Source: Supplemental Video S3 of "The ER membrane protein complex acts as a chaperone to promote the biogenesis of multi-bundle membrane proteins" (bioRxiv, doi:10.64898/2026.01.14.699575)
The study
The authors examine what the ER membrane protein complex (EMC), a membrane protein insertase, does in the biogenesis of voltage-gated calcium channels such as Cav1.2. Among their tools are nanobodies that bind the EMC and can be expressed inside cells.

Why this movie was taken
It is one of three live recordings of cardiomyocytes differentiated from human induced pluripotent stem cells, which express Cav1.2 endogenously. Cultures received lentivirus on differentiation day 5 and were imaged on days 9-10 by confocal microscopy. Here the virus encodes the anti-EMC nanobody C10; companion movies show a control anti-MBP nanobody and another anti-EMC nanobody, G9. Blue is cytosolic BFP, made from the same vector as the nanobody, marking transduced cells. Green is the calcium indicator GCaMP6f, brighter when calcium rises, as in the transients accompanying contraction. Single panel, both colours merged, 319 frames. Scale bar 100 µm. Frame interval not stated; no clock printed. The identification follows the file's caption label and file order; no label in the frames names the nanobody.

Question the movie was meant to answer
What are the calcium dynamics and beating of cardiomyocytes expressing this nanobody?

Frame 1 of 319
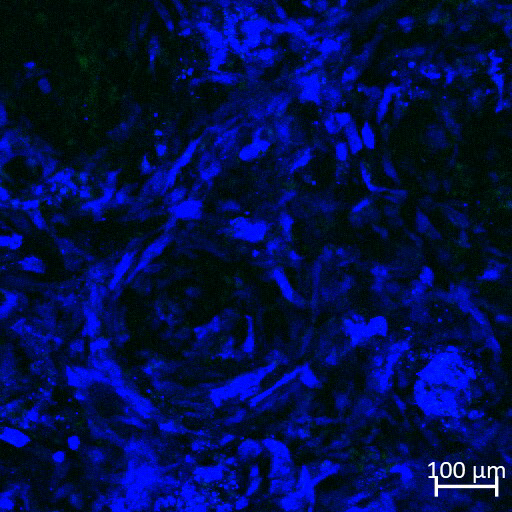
These human iPSC-derived cardiomyocytes normally form an electrically coupled sheet. In such cells, an action potential opens Cav1.2, the calcium that enters triggers further release from the sarcoplasmic reticulum, the myofilaments contract, and SERCA and the sodium-calcium exchanger then clear the cytosol. Gap junctions carry excitation from cell to cell, so transients usually sweep the sheet together. Cav1.2 must first be built and assembled at the ER, where the EMC takes part; the nanobody C10 binds the EMC, and the recording asks how calcium cycling and beating run in cells that have made it for four to five days, long enough for channel supply to change if C10 interferes.

Most of the field carries the BFP transduction marker, at very uneven levels that probably reflect differing vector dose. Elongated BFP-positive cells align in bundles and curve around a sparsely labelled centre, while others sit in rounded clumps; BFP alone does not show that each is a cardiomyocyte. GCaMP6f is barely above background, faintest traces appearing where BFP is sparse, so cytosolic calcium is probably low. One frame cannot separate the rest between beats from lasting quiescence, or from weak indicator expression; the coming frames must show whether transients arise, and whether BFP-positive cells join them.

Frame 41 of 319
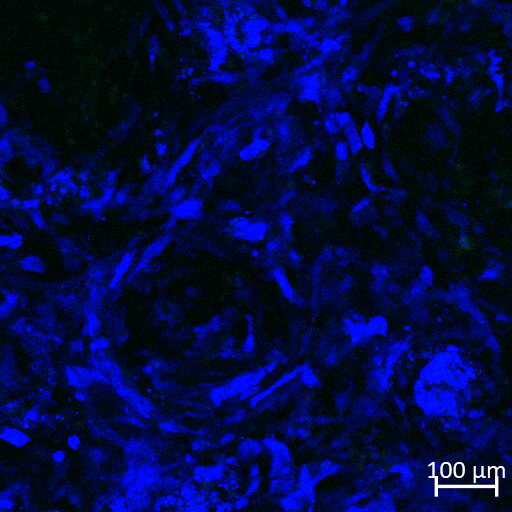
The sheet stays at rest: no coordinated GCaMP6f transient crosses it in any frame so far, and the BFP-labelled bundles and clumps hold their positions to within about 0.4 µm, with no sign of shortening or of passive tugging by beating neighbours. Since contraction requires cytosolic calcium to rise, the stillness agrees with the absence of transients and makes weak indicator expression alone a less complete explanation.

There are two small exceptions. A cell at the far edge of the sparsely transduced corner raises GCaMP6f faintly around frames 17-22 and clears it. In the last two frames a compact rise starts in a weakly BFP-labelled area on the right of the field. Both are probably local release or single-cell firing, because surrounding cells do not join.

The resting GCaMP6f signal falls smoothly by about a quarter and BFP by about a tenth, so bleaching probably contributes. Too little Cav1.2 to trigger release would fit the quiet, but so would a long pause between beats, immaturity or poor health.

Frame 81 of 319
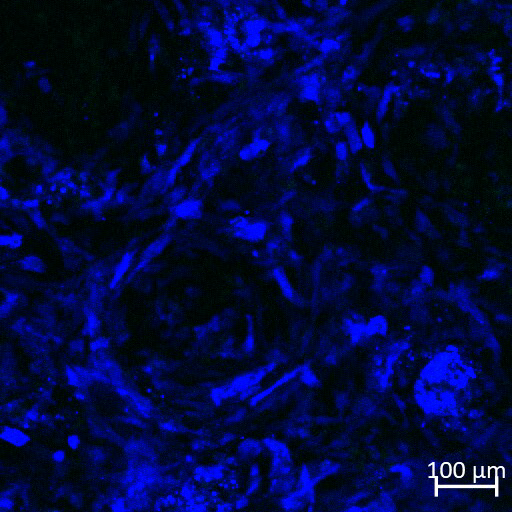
Several separate groups of cells raise and clear calcium on their own while most of the sheet stays quiet. On the right of the field the rise spreads from a compact focus across about 90 µm, peaks near frame 42, dips, peaks again near frame 48 and is gone by about frame 61, so these cells cycle calcium twice. From about frame 43 a second group, in a strongly BFP-labelled cluster at the top of the field, rises within a frame or two, holds a plateau to about frame 50 and clears by about frame 57. Two more strands further down the right side follow near frames 60 and 63.

The later strands might have been recruited slowly from the first group, but the farther one starts before the nearer, which argues against a simple wave. Repeated, lingering rises suit release from internal stores, perhaps through IP3 receptors, or weakly coupled cells firing alone; some could be non-cardiomyocytes.

None of the bundles shortens or gets tugged, even beside the active cells. Calcium entry too weak to drive the sheet is consistent with this, but the strongly BFP-labelled group shows that transduction does not abolish every calcium rise.

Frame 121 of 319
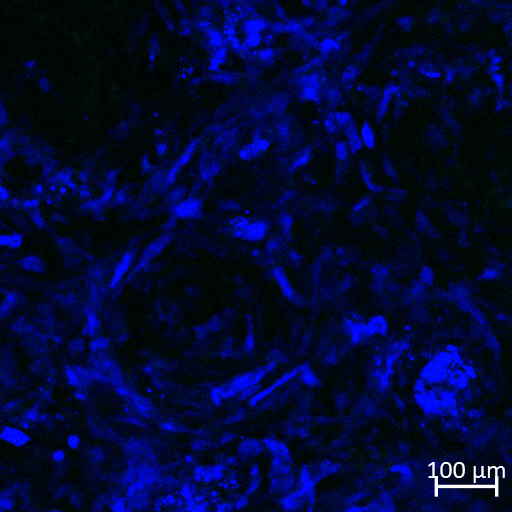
Calcium activity moves to a few single cells in the upper right of the field, while the sheet as a whole stays quiescent. One cell raises GCaMP6f faintly around frames 83-99, a neighbour around 88-110, and a third, more clearly, around 94-110, wavering before it clears. Each rise covers only about 40 µm, roughly one cell, and they overlap in time without merging into a wave. The groups that fired earlier do not fire again, so activity looks scattered rather than paced by one regular focus.

The BFP-positive bundles and clumps neither shorten nor get pulled. The longer the sheet stays still, the less a brief pause between beats explains it. A shortage of Cav1.2 after EMC interference would leave too little calcium entry to trigger sarcoplasmic reticulum release across the sheet, but failed pacemaking or immaturity would look the same here. Rises that outlast many frames are probably slow store release, though without a frame interval their duration is unknown.

BFP dims gradually in all the labelled cells while their outlines stay put, which is probably photobleaching rather than loss of the protein or cell death.

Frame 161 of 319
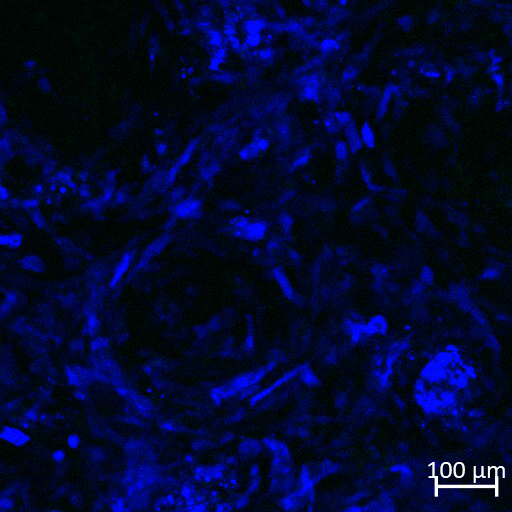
The sheet shows even less activity than before: its cells stay near resting calcium, with only faint, brief, cell-sized rises. The upper-right cell that was active earlier gives a weak rise around frames 133-138, so it can fire again, and a small patch at the right edge rises around frames 131-141. The large groups that fired early on remain silent, and the BFP-positive bundles around the sparsely labelled centre keep the same length and position. Half the recording has passed with scattered local events and no coordinated beat.

Calcium also shows no slow climb, which argues against widespread calcium overload or contracture as the reason for the stillness. The cells probably still hold their cytosol low through SERCA and membrane extrusion, while whatever should trigger release across the sheet is missing. Scarce Cav1.2 would remove that trigger, but absent pacemaking would too. BFP fades a little further within unchanged cell outlines, in line with bleaching; similar loss of GCaMP6f could make small transients harder to detect.

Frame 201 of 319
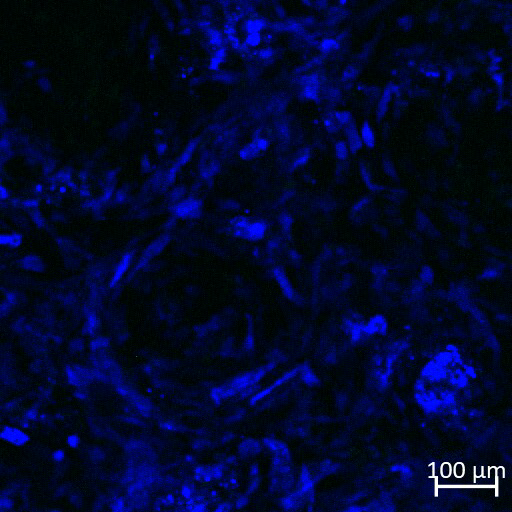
A patch of cells in the upper right raises calcium again, while the rest of the sheet remains at rest. The cell already active twice before rises in three short pulses around frames 179, 183 and 187, and two or more neighbours up to about 130 µm away rise around frames 182-185; all are clear by about frame 190. Their closeness in time suggests weak local coupling or a shared stimulus, but nothing spreads beyond the patch. The cell's repeated firing shows that its stores refill and its indicator works. No bundle twitches.

Elsewhere the quiet extends to weakly BFP-labelled regions, including the centre that the bundles curve around. Cells there presumably made less C10, so if they are cardiomyocytes they might be expected to keep more Cav1.2 and beat on their own, tugging their neighbours. That they do not suggests that even a low nanobody dose is enough, that a mostly silenced sheet draws off their depolarising current through gap junctions, or that these areas hold few cardiomyocytes or little indicator. A culture-wide problem with pacemaking or maturity would also silence both kinds of region, so this stillness does not by itself point to the EMC.

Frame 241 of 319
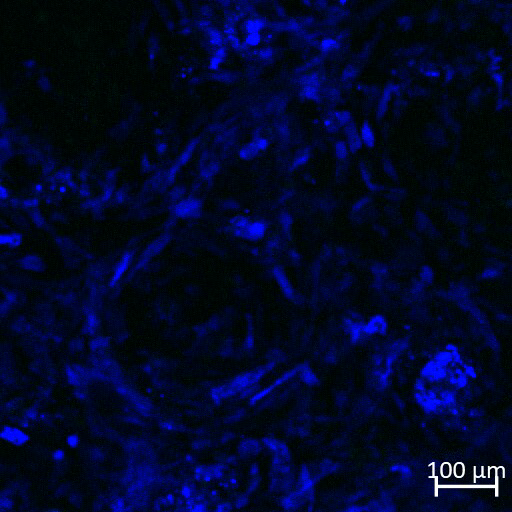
One cell in the sparsely transduced corner raises and clears its calcium, and the rest of the sheet stays at rest. Its GCaMP6f signal climbs by more than half around frames 215-225 and falls back without recruiting neighbours. The cell itself carries BFP, so this is not an untransduced cell escaping the nanobody. The upper-right patch is now silent, and the bundles around the sparsely labelled centre neither shorten nor get tugged. About three quarters of the recording has passed with scattered cell-sized or small-group events and no coordinated beat.

A compact, strongly BFP-positive cell near the large clump shows a BFP-poor core about 10 µm across within a bright rim. The core has been emerging gradually as the saturated BFP signal fades, so it is probably an old structure, such as a nucleus or a vacuole, rather than new damage. The elongated cells keep their shape, so gross cell death does not readily explain the stillness of the whole sheet.

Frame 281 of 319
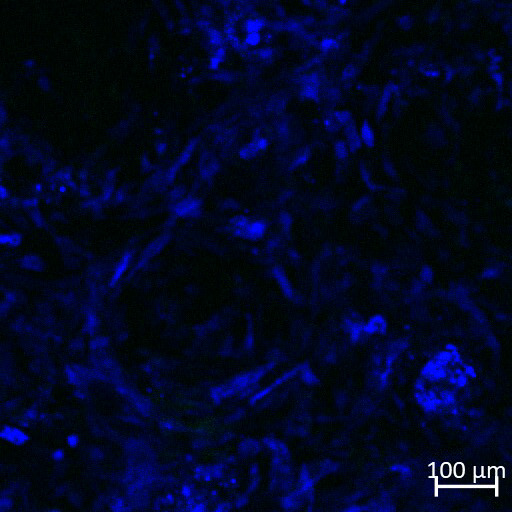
After a quiet stretch, a group of cells along the lower edge of the ring of bundles raises calcium, and the rise grows through neighbouring cells. It begins faintly near frame 268 in one curved strand, follows the cells' curve by frame 274, and near frame 279 jumps within a frame or two in the adjoining cells, so that by frame 281 a stretch of about 120 µm is active. This is local spread over about ten frames, so these cells can pass on excitation or a diffusing signal such as IP3, but only a short way. The strong late signal also shows that working indicator survives here, so bleaching is less likely to explain the silence elsewhere.

The area carries intermediate BFP, somewhat above the field's median, so the activity cannot be put down to cells that escaped C10. The most strongly BFP-positive cells beside it neither join nor shorten. That would fit store release, or weak excitation that fails to recruit neighbours short of Cav1.2, but poor coupling or non-cardiomyocytes would look similar.

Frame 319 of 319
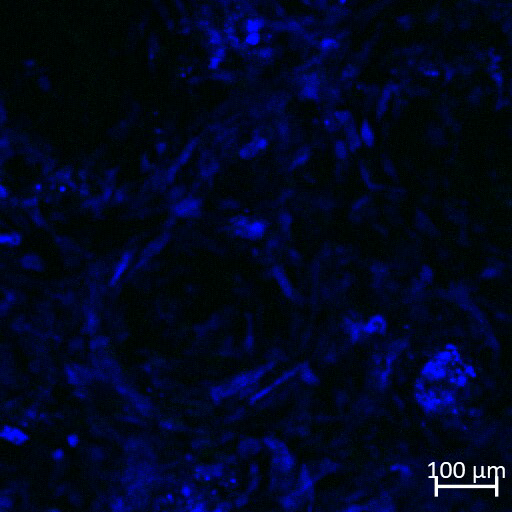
The group along the lower edge of the ring oscillates: its calcium peaks near frames 281, 290 and 301, each time to about 80-90% above baseline, with a weak fourth rise near frame 310. Between peaks calcium falls only partway, and most cells are near baseline by the end, though one adjoining patch stays raised. Regular pulses of similar height suit repeated store release and refilling, or a small group of cells firing slowly on its own; human iPSC-derived cardiomyocytes do have an IP3-releasable store [PMC3069979]. These pulses do not spread further or move the tissue detectably.

The recording therefore ends with scattered local events and no coordinated transient or beat. In the control nanobody recording, by contrast, neighbouring cells flash together about every five frames and the tissue shifts by about 2-3 µm. The quiet therefore does not look like a general failure of these cultures to beat, although each condition is seen in one field. Too little Cav1.2 at the surface would produce this, and nifedipine abolishes whole-cell transients in such cells [PMC3069979], but channel abundance, pacemaking and coupling are not measured here.

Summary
In cardiomyocytes, excitation normally opens Cav1.2, calcium entry triggers sarcoplasmic reticulum release, and gap junctions spread the beat. The EMC holds partly assembled Cav1.2 before it is completed [PMC12186537], and C10 binds the EMC. In this culture no coordinated GCaMP6f transient crosses the sheet in any of the 319 frames, and the BFP-positive bundles neither shorten nor get tugged: residual movement stays below about 0.4 µm.

Scattered local rises interrupt the quiet. A group on the right peaks twice, near frames 42 and 48, while a strongly BFP-positive group at the top of the field is raised at frames 43-56; two more strands on the right follow near frames 60 and 63. Single cells in the upper right rise around frames 83-110, weakly around 133-138 and again at 178-190, and one cell in the sparse corner at 215-225. A group along the lower edge of the ring starts near frame 268 and pulses near 281, 290 and 301. None recruits the sheet. BFP falls to under half within stable outlines, probably by bleaching. With no slow calcium climb or contracture, the cells seem to lack an effective, shared trigger rather than calcium clearance.

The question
The culture shows no coordinated calcium cycling and no visible beating; what remains is rare, local and mostly prolonged calcium activity. About 5% of the field is ever active and under 2% at once, against about 65% and 50% in the control nanobody recording, where cells flash together about every five frames and the tissue shifts by 2-3 µm. The other anti-EMC nanobody, G9, is similarly quiet (about 11% ever active). The descriptive question is therefore answered well for this field. The frame interval is unknown, so rates in seconds are not available, and each condition is one field. Bleaching is an unlikely explanation of the silence, because the indicator still rises by about 90% near frame 290. Too little Cav1.2 after EMC interference fits, and nifedipine abolishes whole-cell transients in such cells [PMC3069979]; failed pacemaking, poor coupling, other EMC clients or poor health are not excluded. Channel measurements and pacing are needed to decide.

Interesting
First, the local rises last several to about twenty frames, whereas control transients fill a single frame, and the lower-edge group pulses about every ten frames with little loss of height. If both were recorded at the same rate, these are not ordinary beats. IP3-receptor release, slow local automaticity or non-cardiomyocytes could explain them. Confidence is high that they are real, low on cause. Test with IP3-receptor block, nifedipine and troponin staining afterwards.

Second, activity does not simply follow BFP. Rises occur in weakly, moderately and strongly labelled cells, and the sparsely labelled centre stays silent. A low C10 dose may suffice, silenced neighbours may draw off depolarising current, or the centre may hold few cardiomyocytes. Test with sparse transduction, gap-junction block and field pacing.

Third, some rounded BFP-positive cells and clumps reveal BFP-poor cores or bright granules as the signal fades. In one compact cell the core is already visible by frame 81 and emerges as saturation recedes, so it probably was there throughout. Nuclei, vacuoles or lysosomal BFP are possible; ER stress is a guess. Confidence in damage is low. Test with nuclear, lysosome and viability markers against the control nanobody.

